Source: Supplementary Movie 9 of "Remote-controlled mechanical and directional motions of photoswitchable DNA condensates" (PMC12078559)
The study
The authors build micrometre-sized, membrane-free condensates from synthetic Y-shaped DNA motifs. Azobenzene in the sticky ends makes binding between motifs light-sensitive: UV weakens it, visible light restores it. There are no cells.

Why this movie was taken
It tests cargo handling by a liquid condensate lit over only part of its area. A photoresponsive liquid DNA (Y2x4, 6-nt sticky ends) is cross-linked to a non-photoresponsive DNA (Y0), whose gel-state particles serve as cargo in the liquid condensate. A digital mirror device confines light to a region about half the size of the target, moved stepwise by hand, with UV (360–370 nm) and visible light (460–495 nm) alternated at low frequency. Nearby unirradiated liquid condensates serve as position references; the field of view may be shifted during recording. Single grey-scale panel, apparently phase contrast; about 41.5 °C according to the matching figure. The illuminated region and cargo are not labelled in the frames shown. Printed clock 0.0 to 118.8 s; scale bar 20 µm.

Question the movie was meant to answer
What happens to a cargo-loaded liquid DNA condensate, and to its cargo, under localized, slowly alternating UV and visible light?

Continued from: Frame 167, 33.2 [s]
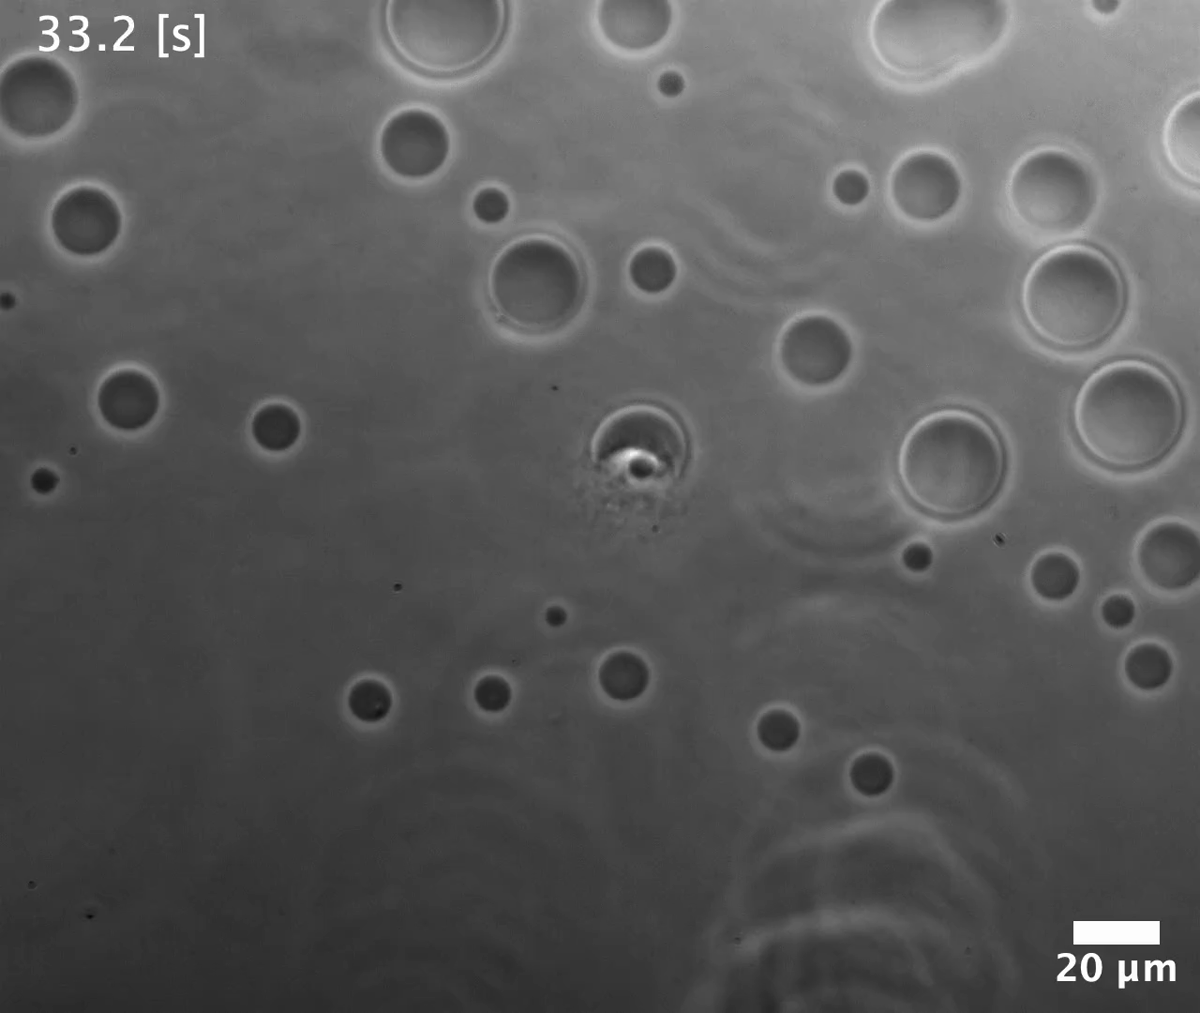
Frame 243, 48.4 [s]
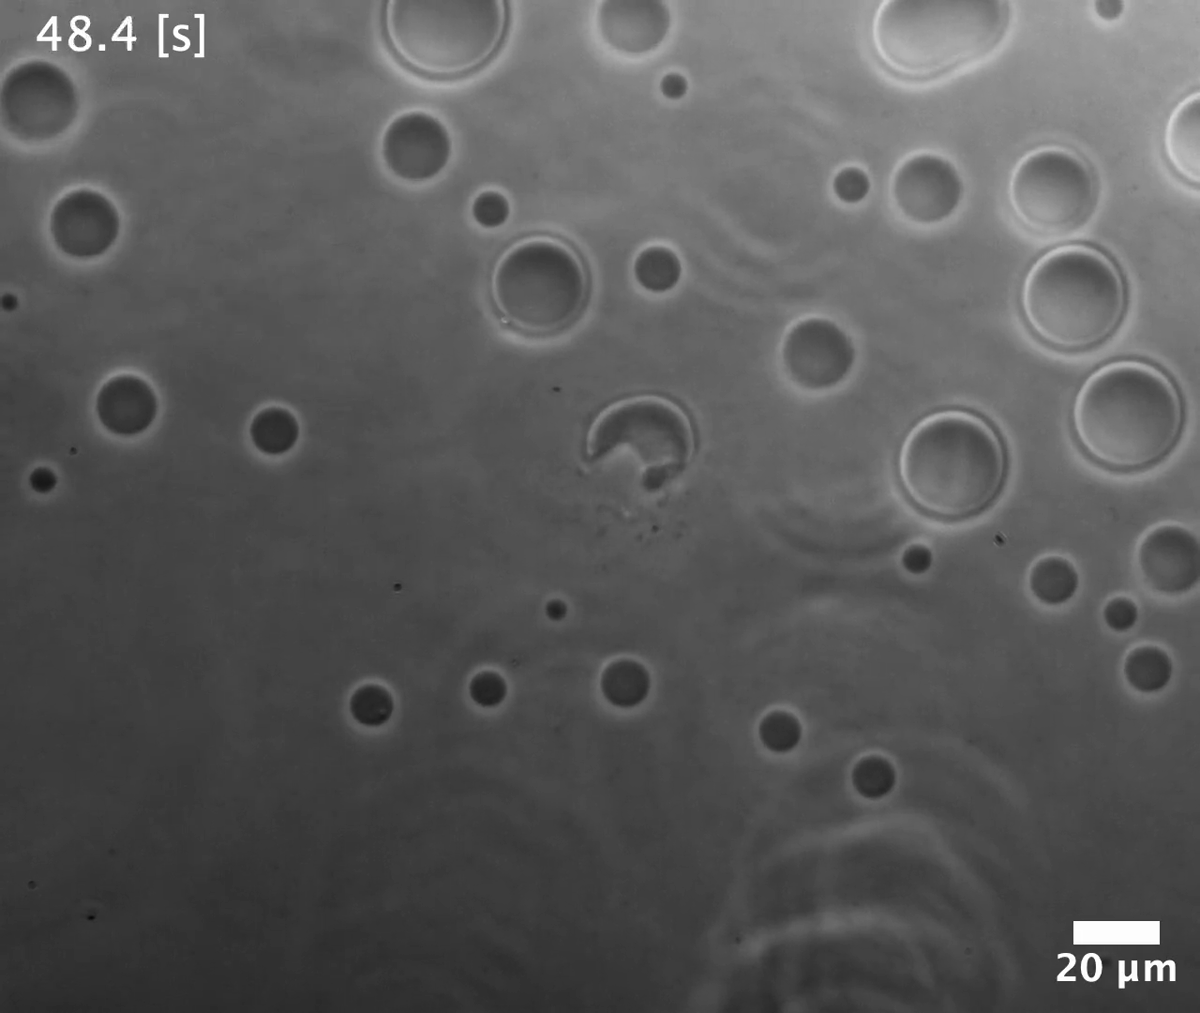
A third round of loosening is now reopening the loaded condensate, probably because UV has returned to the cargo side. The field dropped back to its dimmer level at 33 s, as in the earlier UV rounds, but no slight brightening marks a pulse this time, so the dose is less certain. The response comes in two steps. The cap hardly changes until about 38 s and by 40.8 s has become a notched crescent; after a pause it opens again from about 44.5 to 47 s. It ends about 25 µm across, up from 22 µm. Its outer edge advances about 2 µm away from the gap while the body pales, so liquid is probably flowing outward and thinning, with some DNA escaping at the notch. Unchanged neighbours again argue for a local cause.

The grains beyond the cargo become sparser, mostly in the second step, as expected if they are small condensates of photoresponsive DNA dissolving again. This strengthens my earlier reading over debris.

The cargo remains compact and shifts roughly 3 µm sideways and 2 µm toward the gap, mostly during the second step, ending at the tip of one arm, which seems to reach and wet it. The Y0 cargo is thus probably retained by adhesion and dragged by the reshaping liquid, but not yet carried along with the advancing edge.

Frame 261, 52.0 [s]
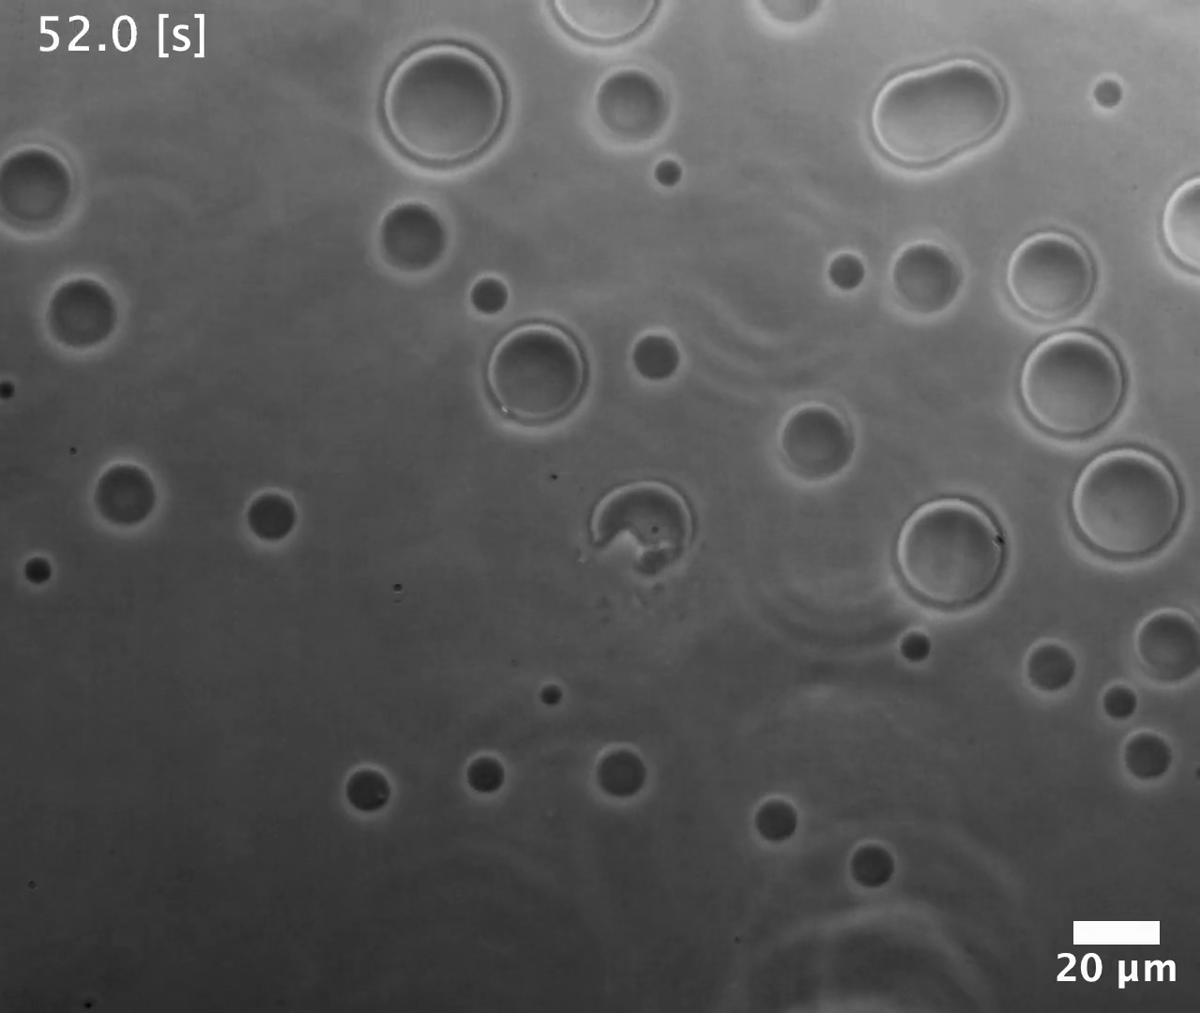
The loaded condensate has paused its spreading and is beginning to draw in, with the cargo still attached. All droplets shift together by about 20 µm between 50.4 and 52.0 s, so this is the field being moved, not transport. Against its neighbours, the target's outer edge stays put, while the arm away from the cargo pulls in by roughly 2 µm and the span narrows slightly. With no new erosion, surface tension is probably acting as UV loosening eases, although the light itself cannot be seen.

The Y0 cargo moves perhaps 1 µm toward the liquid, and the arm meeting it looks broader, consistent with continued wetting, not yet clear re-engulfment. The dark dot now inside the condensate kept its place in the image while the sample moved, so it is optical-path dirt and neither cargo nor a grain.

The notched neighbour, now fully in view, is still elongated. The target's much faster reshaping suggests that light makes its DNA network more fluid, though surface pinning could also hold the neighbour's shape.

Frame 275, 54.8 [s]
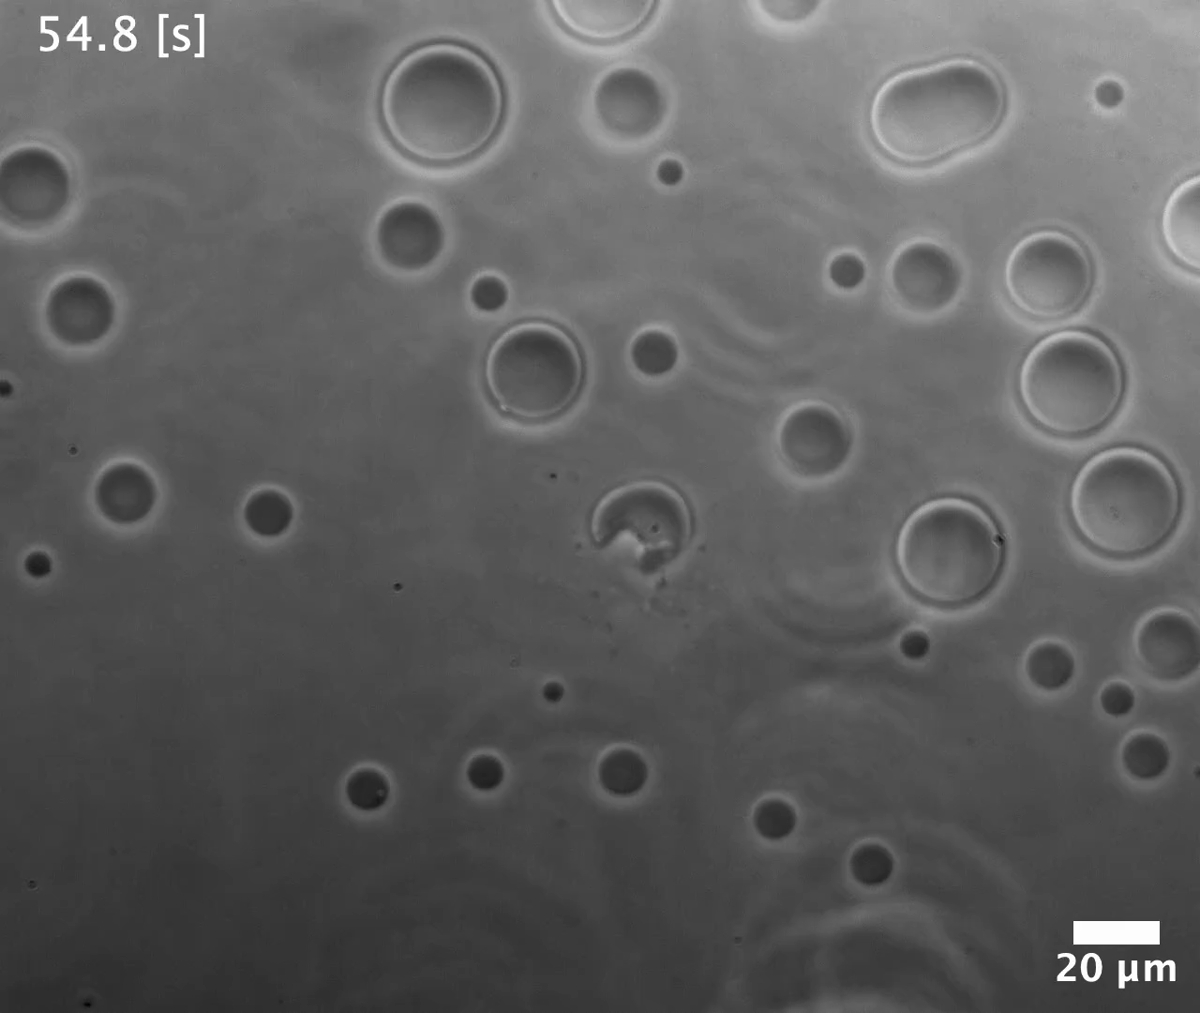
The loaded condensate is in a near-pause: its outer edge holds and its span stays about 23 µm, with no new erosion. Only the arm away from the cargo changes, its ragged tip becoming slightly blunter and the small specks beside it fading. That suggests surface tension is still smoothing the margin, but too weakly or against too much viscosity or adhesion to close the notch within three seconds. The field goes black at 54.4 s and returns at its brighter level, as if the filters had been changed from UV to visible, but no bright patch falls on the DNA yet, so no quick response is expected.

The Y0 cargo remains at the tip of the other arm. It shifts about 0.5 µm toward the liquid, no more than nearby small droplets, which drift the same way by roughly 0.5–1 µm, so this is not evidence of towing. The largest droplets, including the still-notched one, stay put, perhaps because they rest on the glass; this keeps surface pinning a plausible reason for its slow rounding.

Fine grains persist beyond the cargo. They look slightly clearer in the brighter field, but the change is too small to show re-condensation.

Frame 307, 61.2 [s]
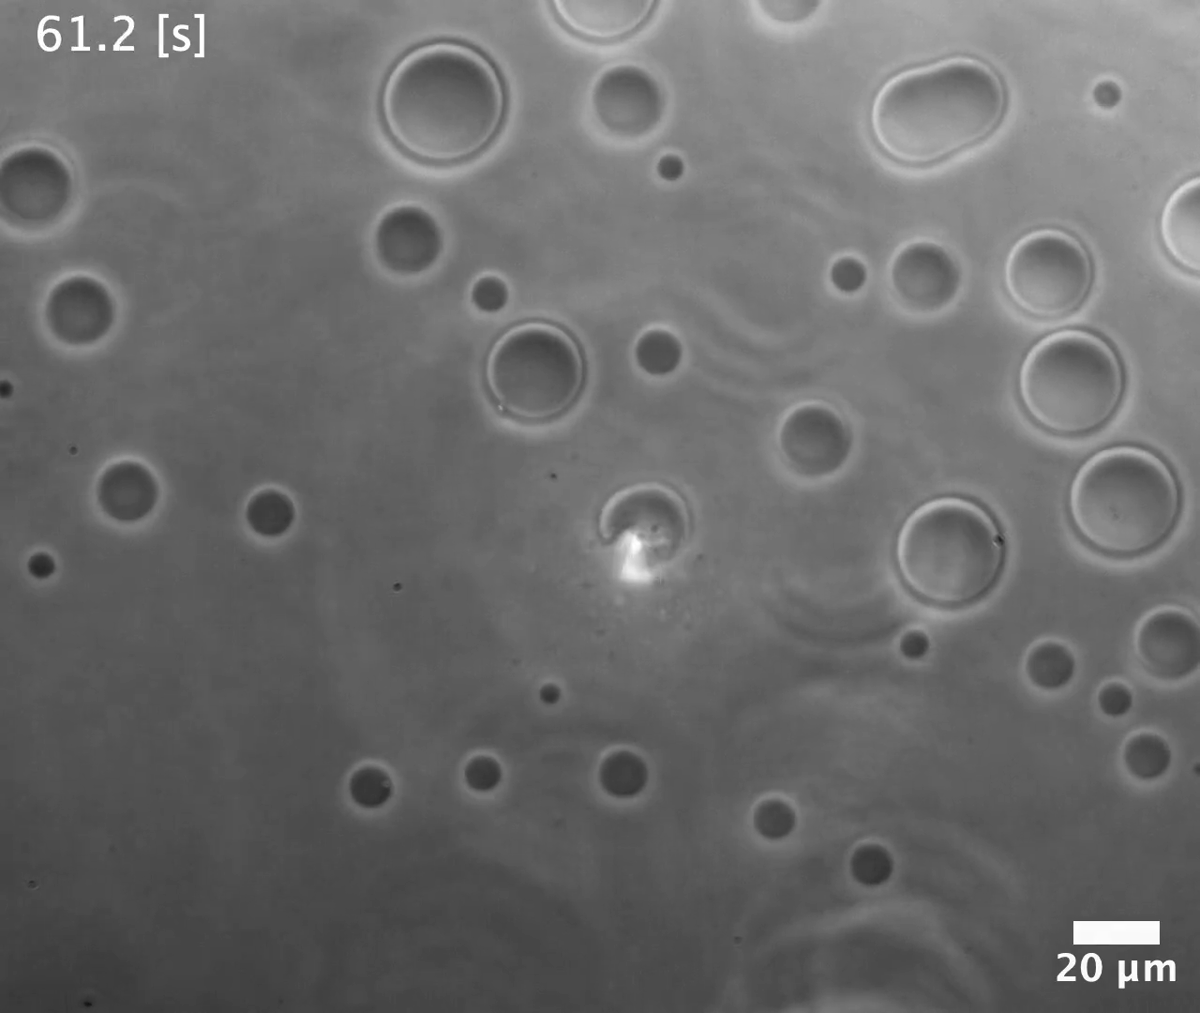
The loaded condensate has regained cohesion in a quick step, probably because visible light is returning its azobenzenes to trans and strengthening sticky-end pairing. It holds its notched shape through 58.8 s, more than four seconds after the probable filter change. A bright patch then fills the gap beside the cargo from 59.2 s, and by 60.0 s the span has dropped from about 23 to 21 µm, with little further change by 61.2 s. So it is the light, not the time since UV, that brings the fast contraction, as at 26 s. The preceding standstill also fits the slow dark relaxation of cis-azobenzene, whose unmodified form has a half-life of 1.4 days in benzene at 35 °C [PMC9951306].

The patch is wedge-shaped, roughly 8 µm wide and 12 µm long, with its point inside the notch. It probably shows the projected light region, which therefore covers only the condensate's rear and the liquid-free space behind it.

Contraction comes mainly from the arm away from the cargo, which draws in about 2 µm while the outer edge holds, so surface tension is closing the droplet around its notch rather than moving it as a whole.

Glare hides the Y0 cargo, so towing or re-engulfment cannot be judged. Grains beyond it look clearer, perhaps DNA re-condensing, though the added light may alter their contrast.

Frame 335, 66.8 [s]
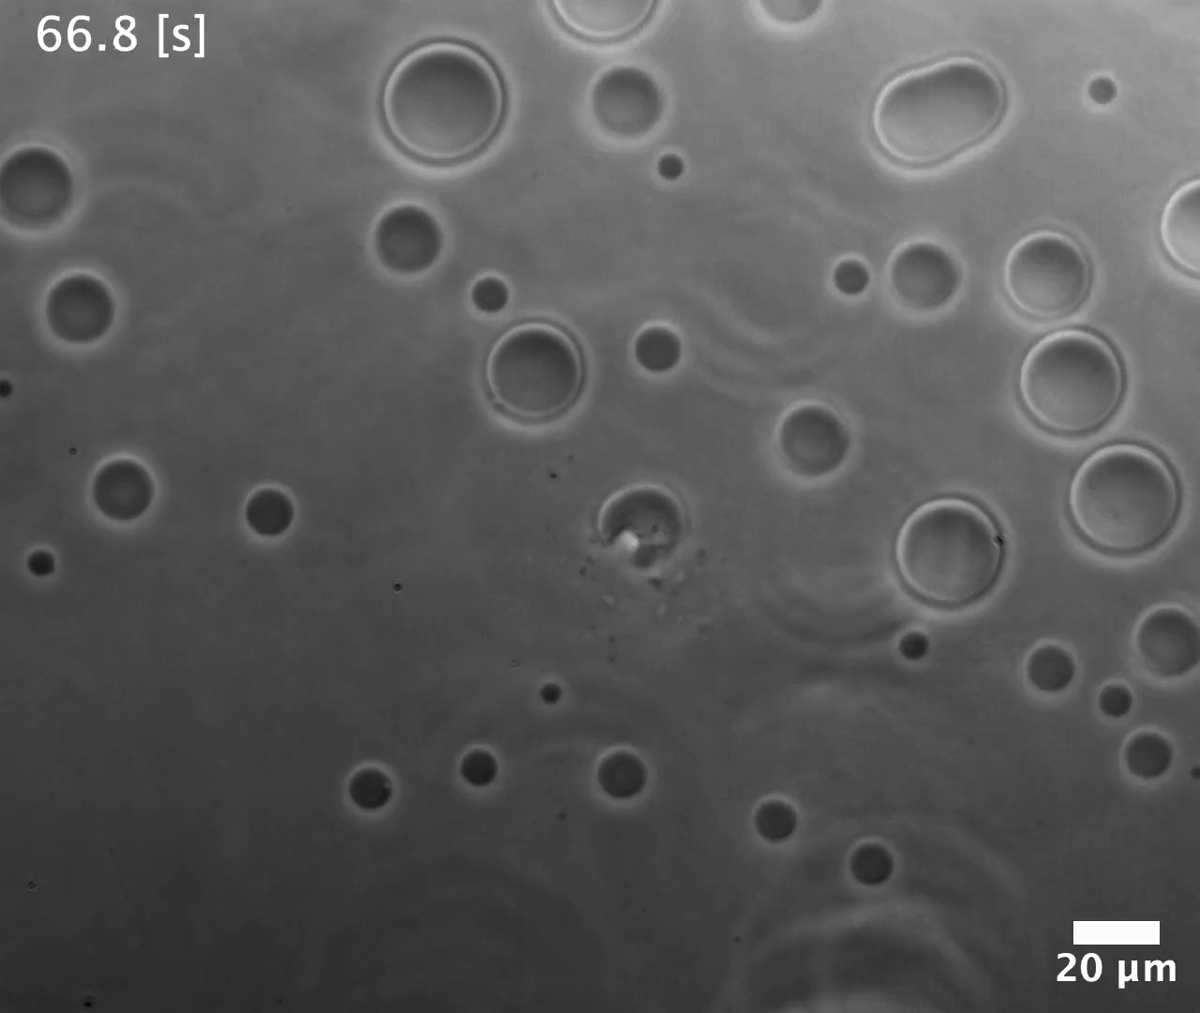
The loaded condensate keeps consolidating, but slowly: its span shrinks by only about 1 µm, to roughly 20 µm, with no new erosion. The bright patch is off from 61.6 s, returns at 62.8–64.4 s and is off again by 64.8 s, so visible light is probably given in pulses. The second patch lies about 4 µm farther forward, its point now inside the condensate's body, so the lit region has been stepped in the direction the liquid is moving. Most of the quick recoil came with the first pulse, and stronger sticky-end pairing may now also make the liquid more viscous, slowing its rounding. The field goes black at 65.6–66.0 s and returns dimmer, probably the switch back to the UV filters.

Beyond the cargo, the grains darken and multiply, and they stay clear once the patch has gone. This removes my doubt about added light and supports dispersed motifs re-condensing locally rather than rejoining the parent droplet.

A compact bright spot and a darker lump now sit at the notch. Either could include Y0 cargo, which therefore probably remains attached, but re-engulfment is unproven.

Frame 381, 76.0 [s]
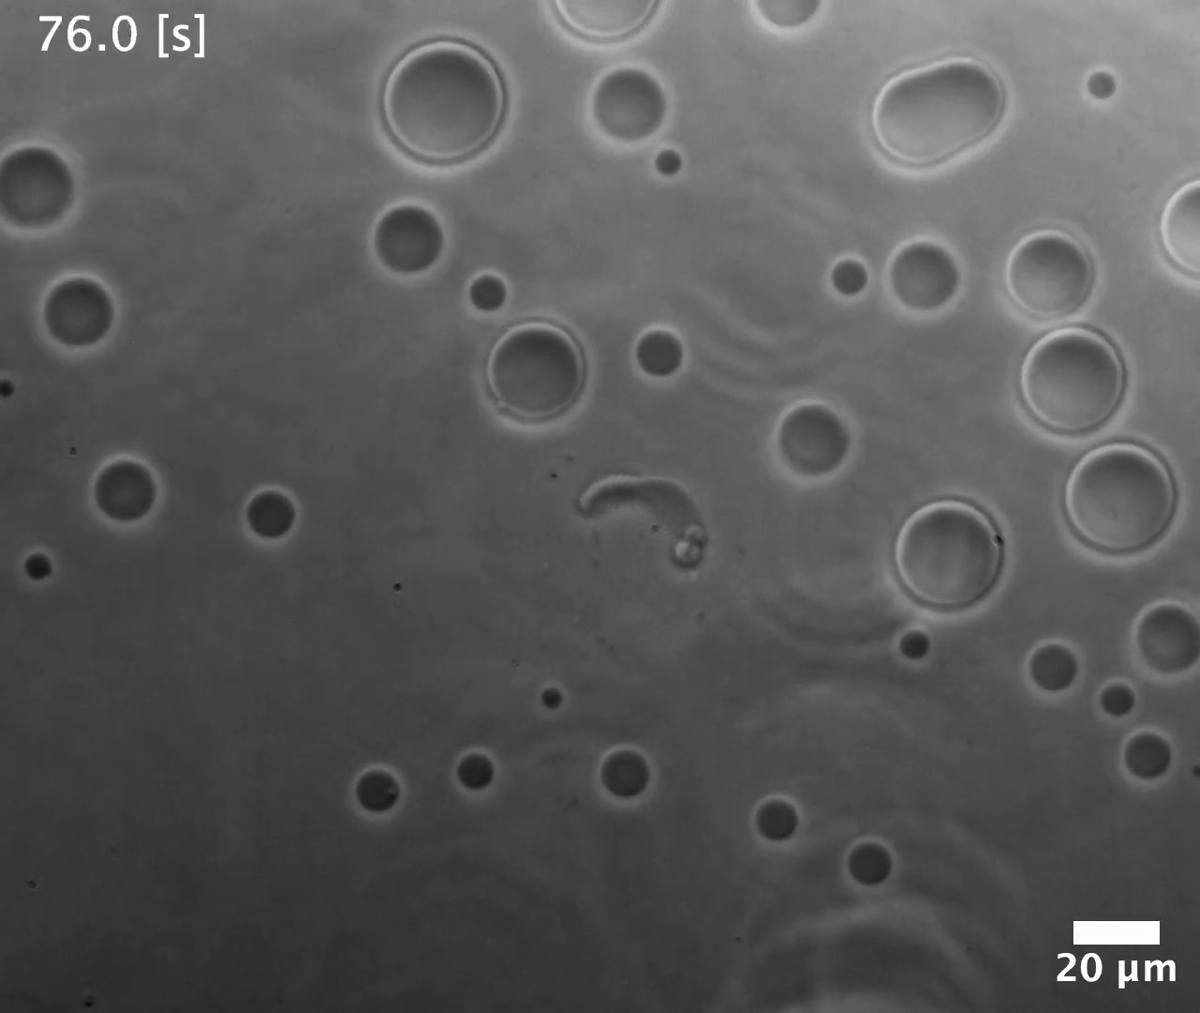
The loaded condensate is loosening for a fourth time, and this time its flow carries the cargo. It holds its notched shape until about 69.6 s. By 71.2 s it is opening, and it then thins into an arc about 30 µm across, up from 20 µm, whose outer edge advances 2–3 µm away from the gap. UV has probably returned, weakening sticky-end pairing so the liquid spreads as well as dissolves: the field brightens slightly at about 70.0–71.6 and 73.6–76.0 s, and opening follows each time. The grains beyond it largely vanish too, supporting their identity as re-condensed photoresponsive DNA.

Two compact, touching bodies, probably the Y0 pair, emerge from the dark lump as the surrounding liquid clears. They travel roughly 8 µm sideways at the tip of the lengthening arm, while neighbours move about 1 µm or less. The cargo thus probably stays attached and is dragged, though not yet along with the advancing edge. The bright spot at the notch disappears without becoming a particle, so my suggestion that it might contain cargo now looks unlikely.

